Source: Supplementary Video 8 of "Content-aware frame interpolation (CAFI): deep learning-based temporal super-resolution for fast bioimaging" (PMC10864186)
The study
The authors adapt two deep learning networks, Zooming SlowMo (ZS) and Depth-Aware Video Frame Interpolation (DAIN), to predict missing images between pairs of recorded microscope images, and test them on several kinds of movie.

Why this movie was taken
It is the test on fluorescently labelled lysosomes in living SH-SY5Y cells (human neuroblastoma line). Bright spots are lysosomes, shown in grey; the Methods describe labelling with the lysosomal copper(I) probe FLCS1. Point-scanning confocal (Leica SP5, 63x oil objective), one frame per second. Every second image was removed, once or twice, and the gaps refilled: 2x CAFI, then 4x iCAFI (interpolation applied repeatedly). Title cards separate the parts. The last frame has four panels of the same field: Ground Truth (top left, full recording), Input (bottom left, thinned recording), iCAFI (DAIN) (top right), iCAFI (ZS) (bottom right); other parts may differ in labels. A small clock is printed in each panel. Scale bars 5 µm (full view) and 2 µm (zoomed view).

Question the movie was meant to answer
How do lysosomes move in the full recording, and how do the interpolated panels compare with it?

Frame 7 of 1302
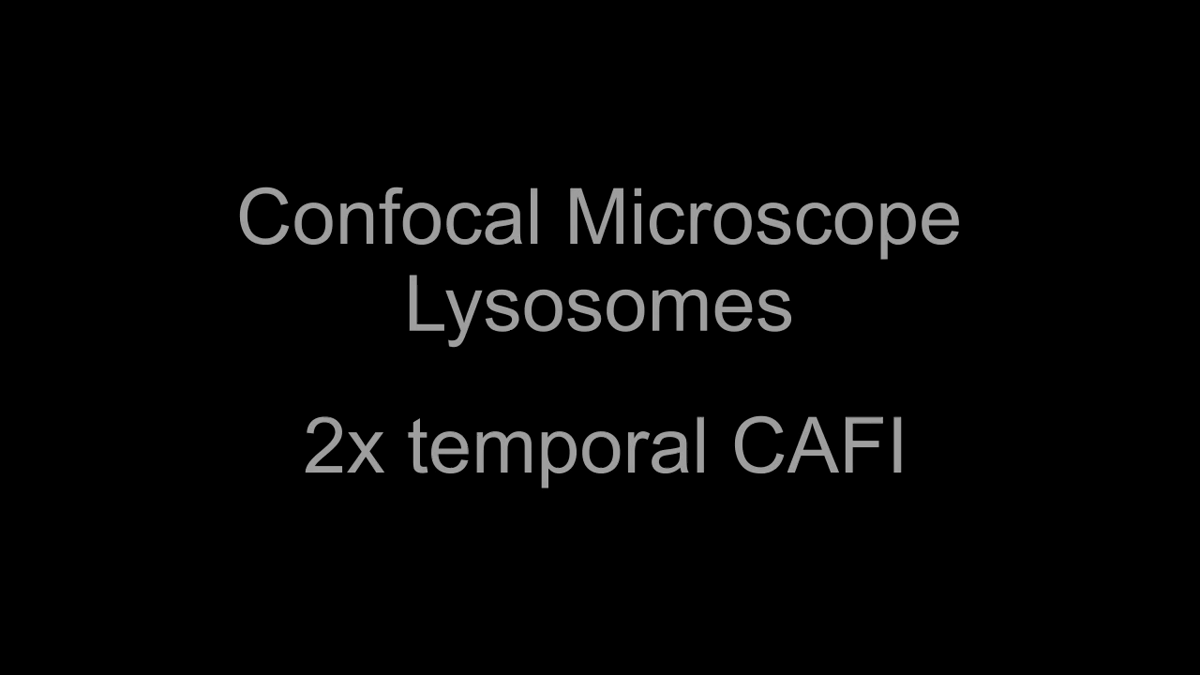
Lysosomes are the acidic, membrane-bound organelles in which SH-SY5Y neuroblastoma cells break down material delivered by endocytosis and autophagy, and they also store and release metals such as copper. The probe FLCS1 reports copper(I) in lysosomes, so a bright spot should mark a lysosome, although its brightness may also depend on copper content and on how much dye has accumulated.

In other mammalian cells, lysosomes alternate between jiggling in place, held by crowded cytoplasm or by tethers to the ER and cytoskeleton, and directed runs along microtubules. Dynein pulls them toward the cell centre, while kinesins, often recruited through BORC and Arl8, carry them outward. Runs commonly reach about a micrometre per second, so at one image per second a running lysosome can jump more than its own diameter between images, and dropping every second image doubles that gap. The experiment therefore asks whether the networks can restore the true paths, with fast runs, reversals and crossings of look-alike lysosomes probably the hardest cases.

No cell is in view yet: this frame is the title card for the 2x part, so it says nothing about where the lysosomes are or how they move.

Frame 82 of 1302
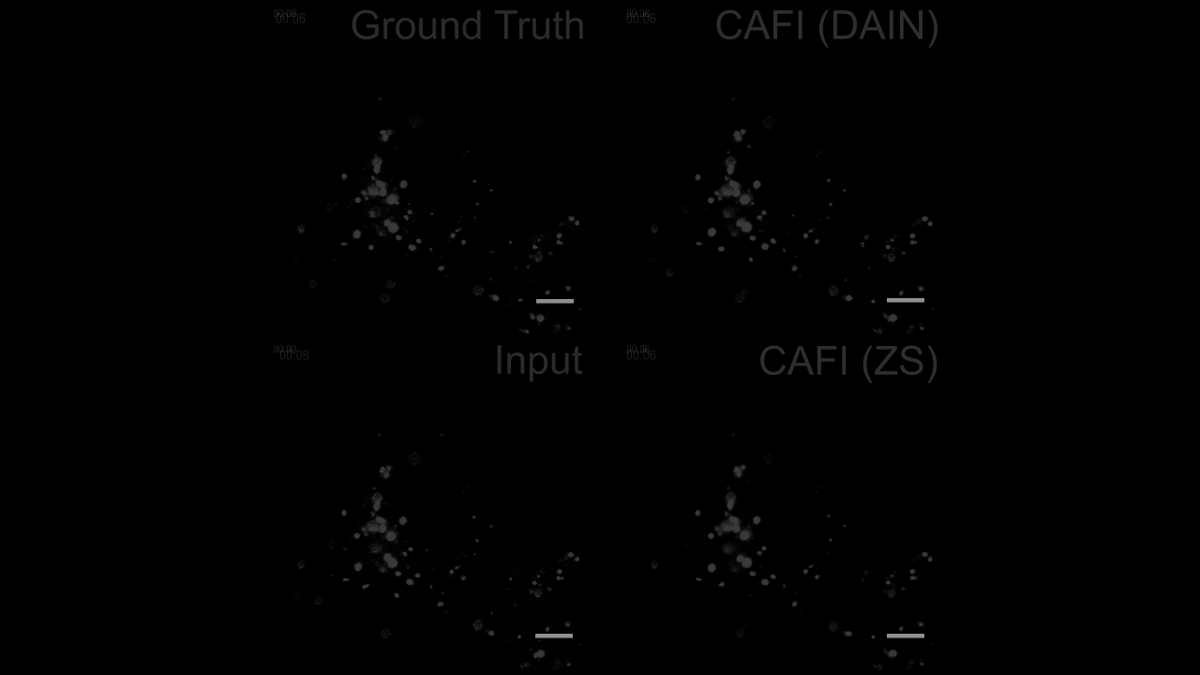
The SH-SY5Y lysosomes come into view unevenly spread: a dense cluster of roughly 8 by 15 µm holds most of the large, bright ones, smaller ones are scattered between it and a second, looser group. Beside the cluster lies a dark oval of about 10 by 14 µm, almost empty of signal and rimmed by faint haze and small lysosomes, so it is probably the nucleus, although nothing labels it. In other cells, dynein gathers lysosomes near the centrosome and kinesins disperse them, so a perinuclear cluster like this is expected. The looser group could belong to a neighbouring cell or to another part of this one, since no membrane is labelled.

The lysosomes range from about 0.5 to 1.5 µm, as expected for a mix of small and fused or loaded organelles. A few dim, mottled bodies outside the cluster may hold less copper or probe, or lie partly out of focus; the view is still fading in, so absolute brightness says nothing about copper.

Both networks reproduce the main arrangement, but some faint bodies differ among panels. With the Input clock apparently reading a couple of seconds later, that mismatch may partly be movement, and one still view cannot separate it from interpolation error.

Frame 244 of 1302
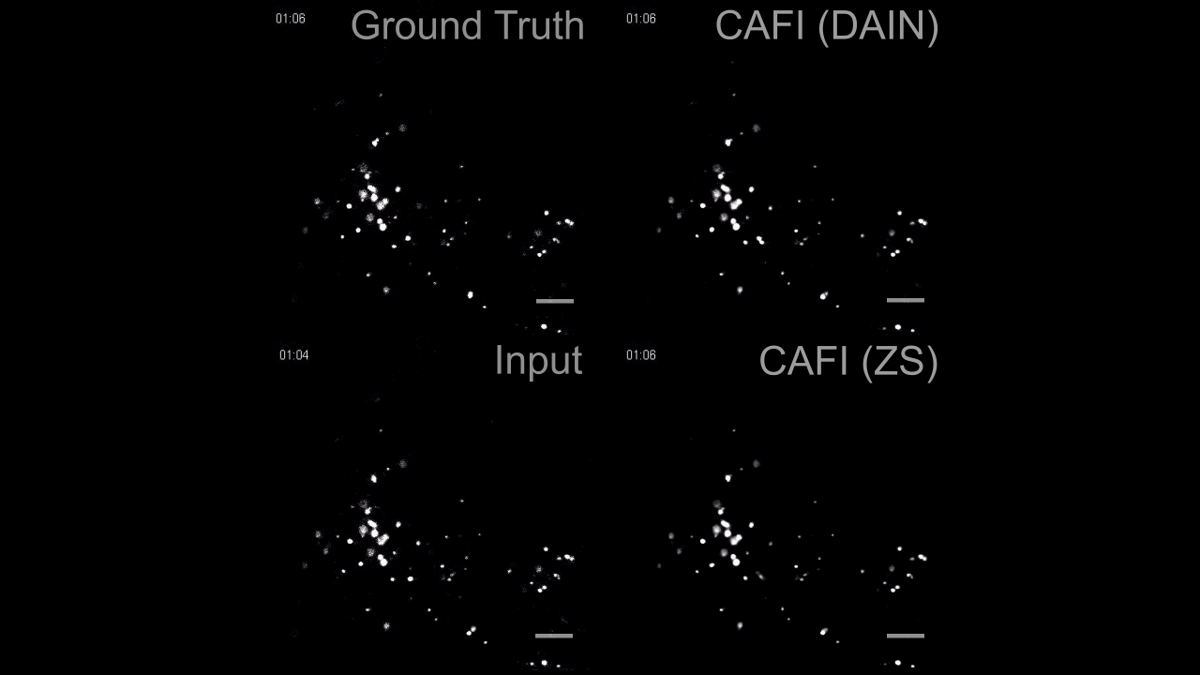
Over this minute most SH-SY5Y lysosomes stay near where they began, as if confined by crowding or tethers, while others move or leave the plane. The fastest are two dim bodies outside the main cluster, which apparently run side by side about 3 µm toward it between 00:08 and 00:10 (near 1.5 µm/s, a motor-like speed) and then slow sharply. The cluster roughly keeps its place, and fewer faint bodies remain throughout. Total signal falls by roughly half in both the cluster and the second group, which points to bleaching across the field more than to dispersal. Between the two groups, a second lysosome comes to lie against a bright one by 00:46 and remains beside it. This is probably docking, but fusion is not shown: the two are still distinguishable in the Input at 01:04.

The printed clock advances in steps of about 2 s in the full recording and 4 s in the Input, twice the stated one second, so this part probably shows only every other recorded image and a run could be missed more easily. At 01:06 the networks must fill a gap. Both keep the slow bodies, but beside the cluster DAIN draws a doublet and ZS a faint smear where Ground Truth has one compact lysosome, probably one that moved too far between inputs.

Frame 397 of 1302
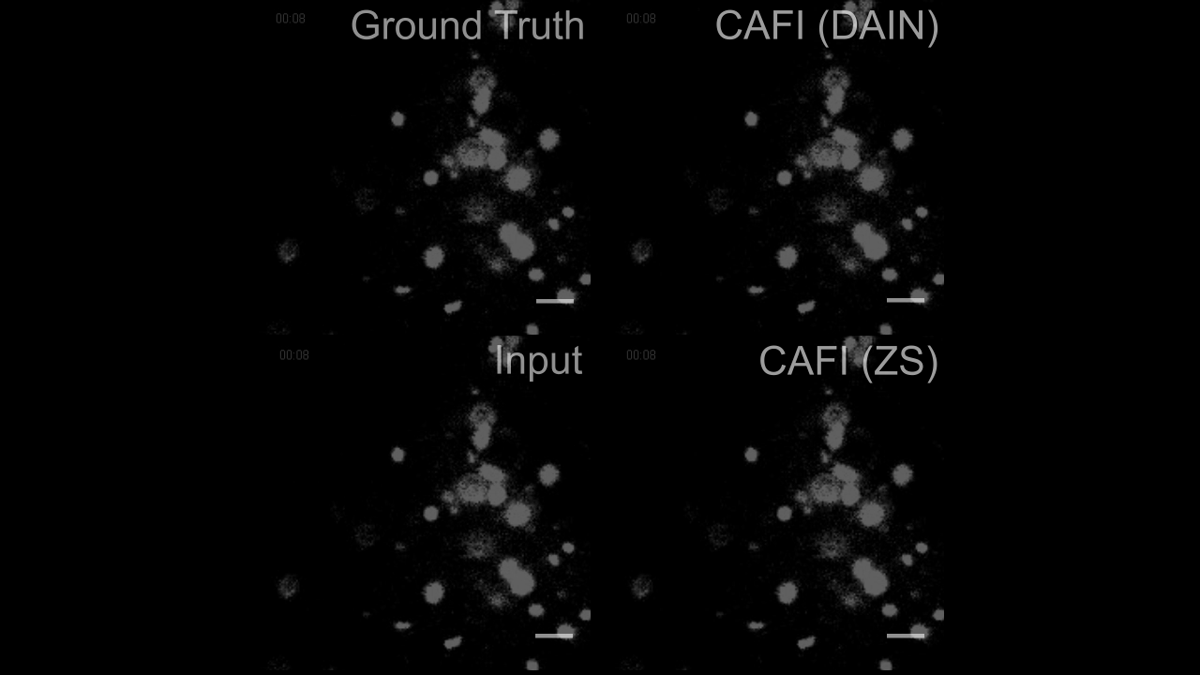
Lysosomes that had stayed put now break into transport, so confinement in these cells can be temporary. Between 01:16 and 01:26 the bright lysosome beyond the main cluster moves about 3 µm to the cluster's edge and stops, as dynein would produce if the cluster is perinuclear. After 01:34 a bright lysosome from the docked pair leaves for the second group, covering roughly 4.5 µm by 01:42 (0.6 µm/s on average) and then slowing, while a faint neighbour passes it the other way, about 1.9 µm by 01:40. Opposite runs side by side suit microtubules serving both kinesin and dynein. The runner is elongated or two-lobed, so its partner may have travelled along, though fusion or loss of focus remains possible. DAIN places the runner close to Ground Truth at 01:42 but draws two bodies at 01:38; ZS leaves faint blobs at both times, all missing from the Input. Faint lysosomes keep disappearing as both groups dim in parallel, again as bleaching would cause.

The zoomed view starts over at 00:08 on the main cluster, so it does not continue these runs. Here some lysosomes abut without showing fusion, and one dim body has a darker centre, perhaps a probe-poor lumen. The panels agree, but the Input holds this time point, so interpolation is not yet tested.

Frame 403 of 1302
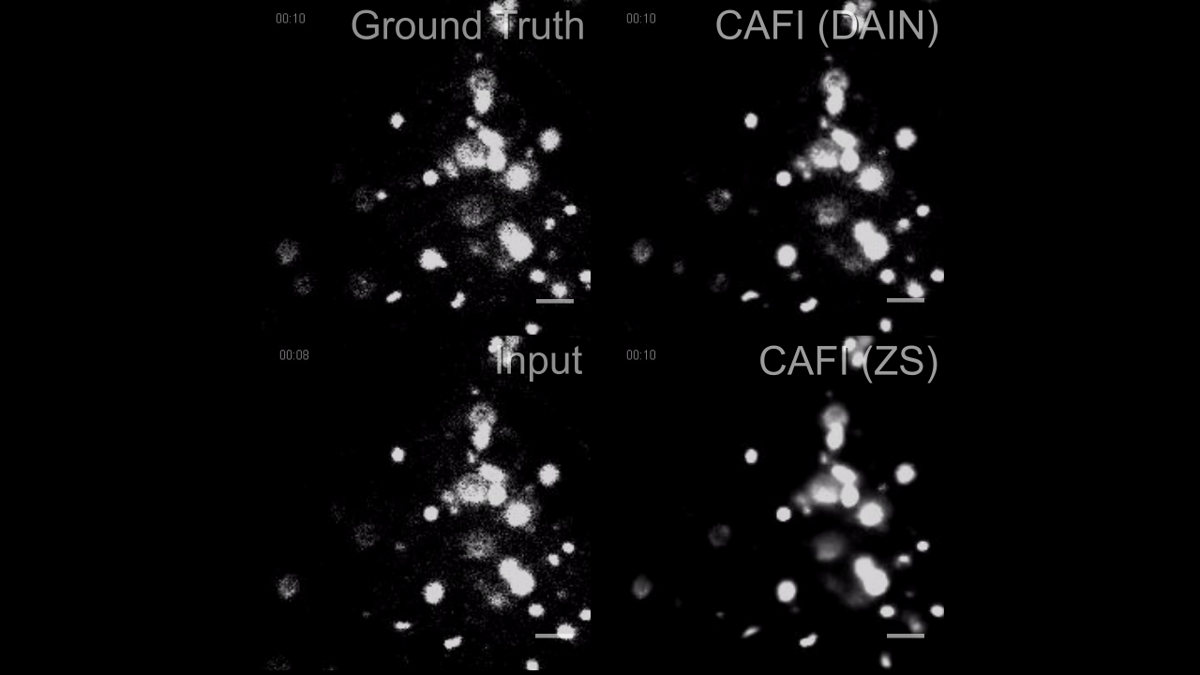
Within one 2 s step, the large lysosomes stay put while several small or dim ones shift, as expected if bigger organelles are held more firmly by crowding and tethers. Two dim, mottled bodies move farthest: at the lower margin of the view at 00:08, both apparently sit about 3 µm nearer the cluster at 00:10, having shifted in the same direction. Near 1.5 µm/s, this suits parallel transport along microtubules, by dynein if the cluster is perinuclear, better than two chance arrivals from another focal plane, although their identity across the gap is only probable. A small bright lysosome now lies beside another dim body; a faint spot about 1.3 µm away at 00:08 could be the same organelle, moving near 0.7 µm/s, but an arrival from another plane fits too. One large round lysosome gains a side bulge, probably a small neighbour touching it rather than a fusion. Two elongated lysosomes below tilt and shift slightly.

With the Input still at 00:08, this is the first interpolation test in this view. Both networks keep the large lysosomes but miss the bright newcomer and the bulge. DAIN draws faint bodies in partly different places; ZS largely omits them and smooths away the mottling, so its texture should not be read as lumen structure.

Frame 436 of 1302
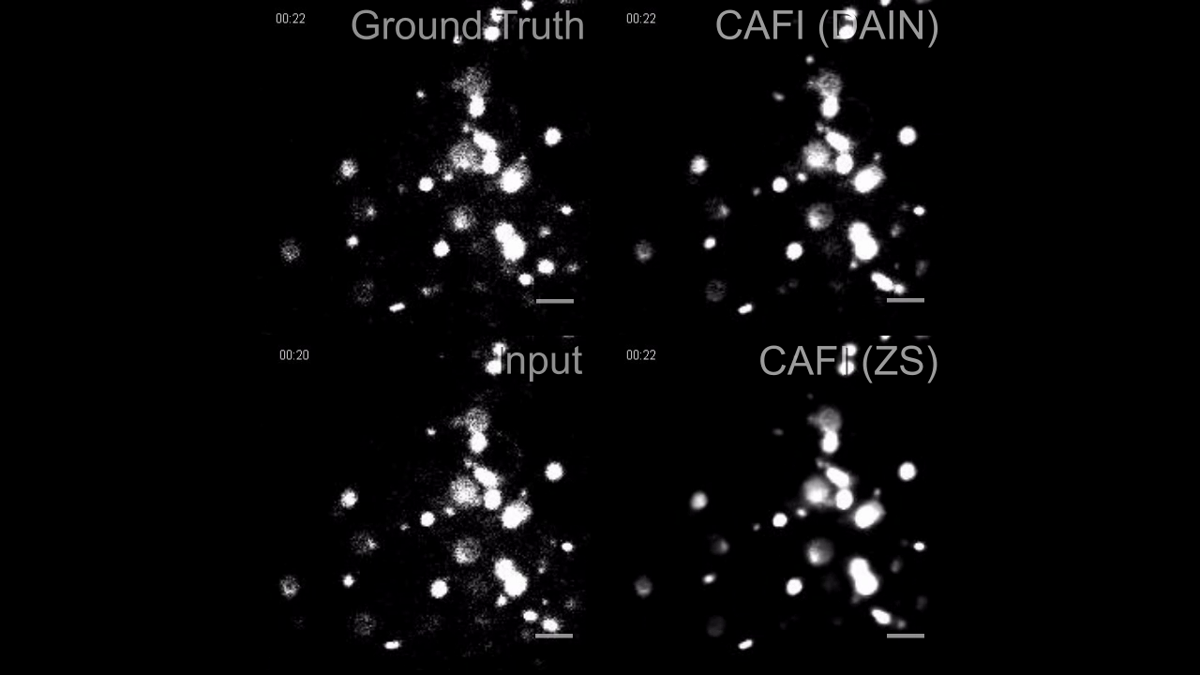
Lysosomes in this part of the cell switch between holding and running within seconds. One bright lysosome beside the cluster hardly moves until 00:16, covers about 2 µm by 00:18 (near 1 µm/s) and another 1 µm by 00:20, then almost stops. Such start-and-stop motion suits microtubule motors engaging and then releasing or meeting a tether; away from the cluster, kinesin is the likelier motor. A dim, mottled lysosome travels about 3.5 µm toward the others over the 12 s and becomes compact and bright, probably rising into focus rather than gaining copper.

The bulge on the large round lysosome separates as a small body by 00:12, which supports brief contact over fusion. The newcomer stays against its dim partner but fades, so docking fits, with fusion or loss of focus unresolved.

At the interpolated 00:18, DAIN leaves the runner near its start and ZS shows only a faint body near its end. By 00:22 it has slowed and both place it well, but they draw a streak where two small lysosomes lie apart.

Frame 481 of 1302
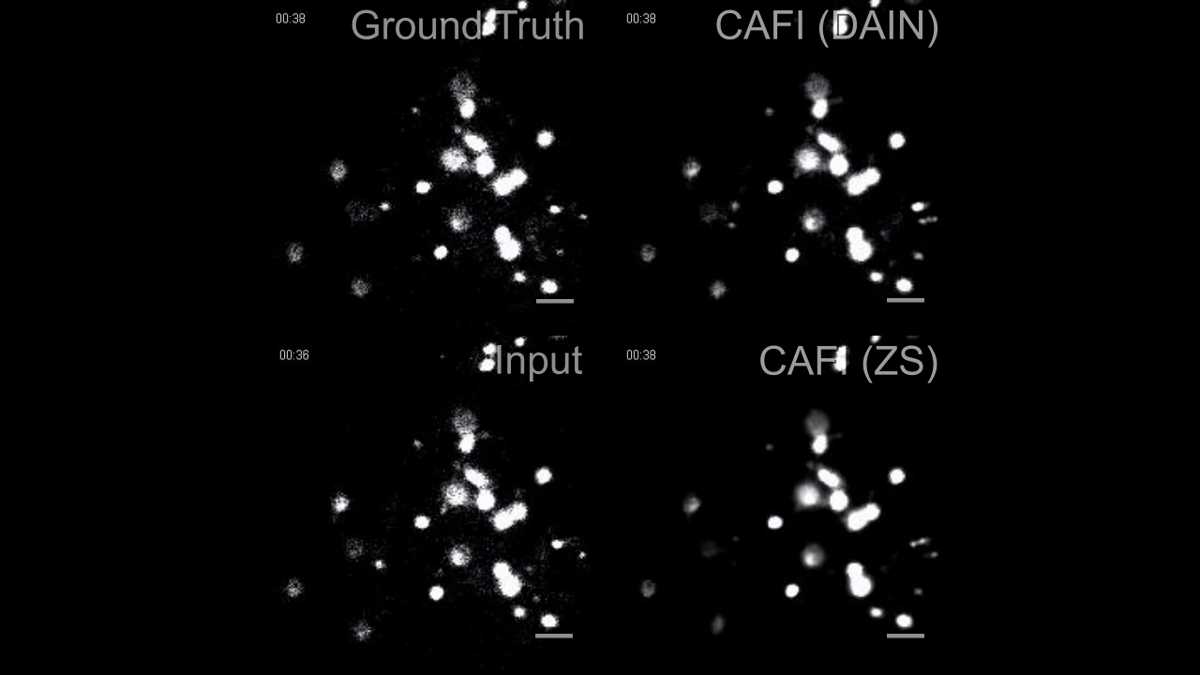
Most of the larger lysosomes hold their neighbourhood for these 16 s, but the upper cluster shifts sideways by about 0.5 µm almost as a unit while lysosomes lower down move less and an outer one shifts the other way. The uneven shift argues against simple stage drift and suggests the cytoplasm or a shared tethering network carries them together.

Smaller lysosomes behave individually. The pair below the cluster touches at 00:24, is about 1.7 µm apart at 00:26, nearly meets again at 00:32 and has parted by 00:34, so its contacts are brief and without full fusion. A large round lysosome at the cluster's side, briefly elongated at 00:18, is two-lobed by 00:28 and stays so; a dim neighbour probably lies against it, though elongation is possible. The small newcomer that had rested against a dim body is left about 1 µm behind by 00:32 as that body drifts off, and is lost by 00:34. A short, elongated lysosome fades out by 00:32, probably by leaving focus.

On the far side, one small lysosome creeps below 0.2 µm/s on average until about 00:32, then apparently jumps about 1.2 µm between 00:36 and 00:38, a motor-like speed. At this interpolated time DAIN splits it into two faint spots near its old and new positions, and ZS nearly loses it.

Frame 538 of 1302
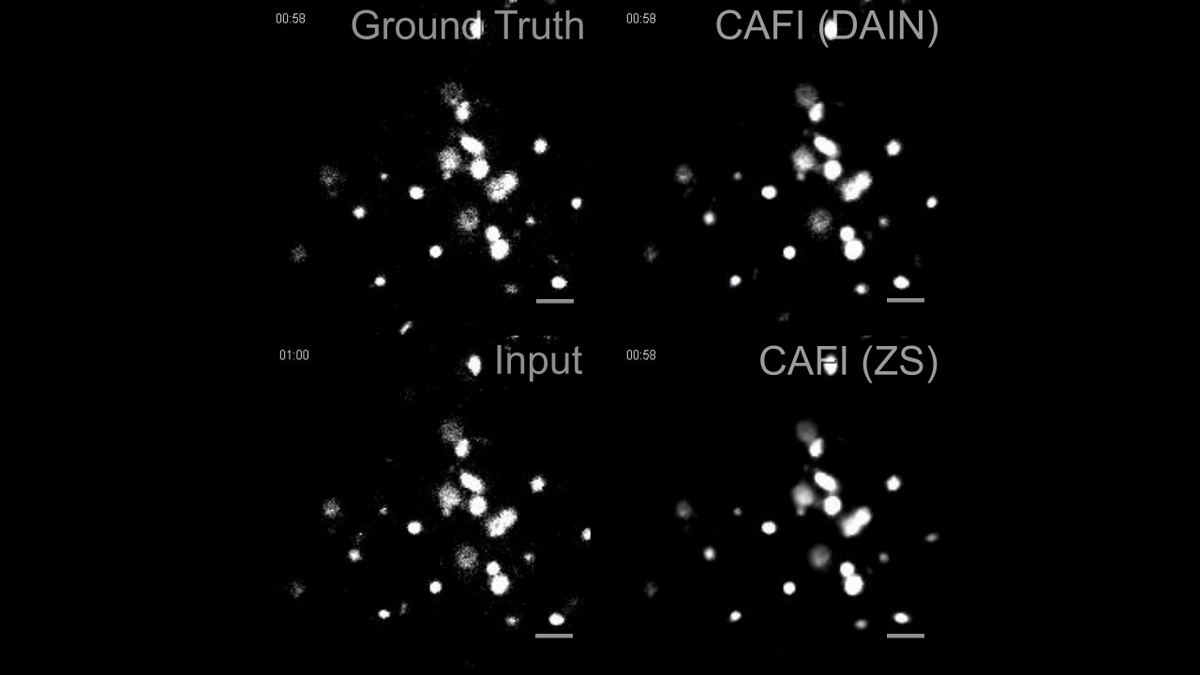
The cluster stays mechanically coupled: its lysosomes keep their arrangement while drifting about 0.3 to 0.6 µm, and some outlying ones shift the other way, again against stage drift. The two-lobed body now resolves into two round lysosomes, which supports contact over elongation. At the top edge, by contrast, two abutting lysosomes become one oval by 00:40 and stay so for 20 s, which fits fusion, but stacking in depth or loss of one from focus is not excluded.

Two dim bodies give way to compact, bright ones between 00:52 and 00:56, while the central lysosome has become more diffuse. Opposite changes favour movement in depth over bleaching.

A small outer lysosome, slow since 00:44, leaves at about 0.3 µm/s after 00:56. A rod-shaped one at the lower edge apparently covers 1.3 µm in 2 s, so motor transport may be stretching or blurring it. At interpolated 00:58, DAIN places the outer runner well but leaves the rod faint near its earlier position; ZS smears the runner and omits the rod.

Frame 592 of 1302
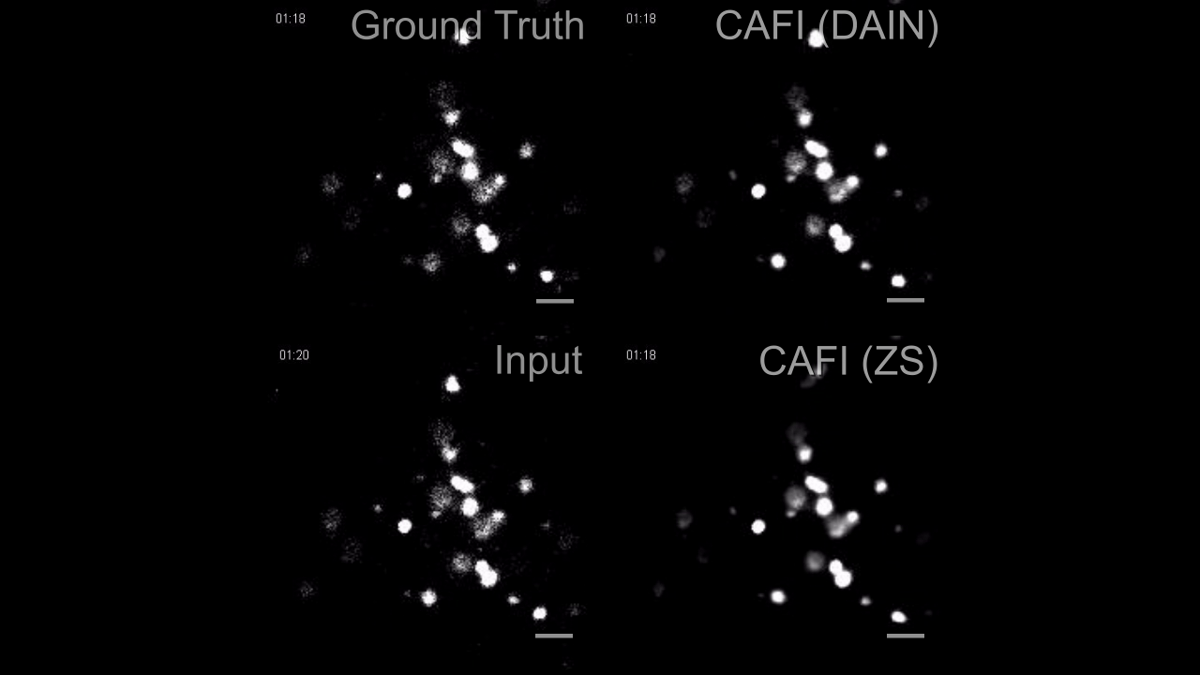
The cluster lysosomes keep their arrangement while drifting about 0.5 µm together over 20 s, whereas dim ones on the far side move little or the other way, again suggesting a shared cytoplasmic framework. An elongated body at the cluster's side resolves into a large, mottled lysosome and a small, bright one, so it was probably two organelles touching rather than fusing.

The top oval shows a side lobe from 01:06 to 01:10 and is compact again by 01:12, so it may still be two lysosomes held together, or have met a third briefly. It then moves about 1.5 µm toward the cluster between 01:16 and 01:20 (0.4 µm/s), compatible with dynein if the cluster is perinuclear. The outer runner stops at the edge of view by about 01:00; at 01:06 it turns from compact to broad, dim and mottled in nearly the same place and stays so, which fits a change of focal depth better than transport away.

Below the cluster, one lysosome turns dim, broader and mottled at 01:18 but is bright again at 01:20. This rules out bleaching and probably reflects a brief excursion in depth. Both networks draw it bright throughout, missing that change. DAIN places the moving top lysosome well; ZS leaves a faint smear.

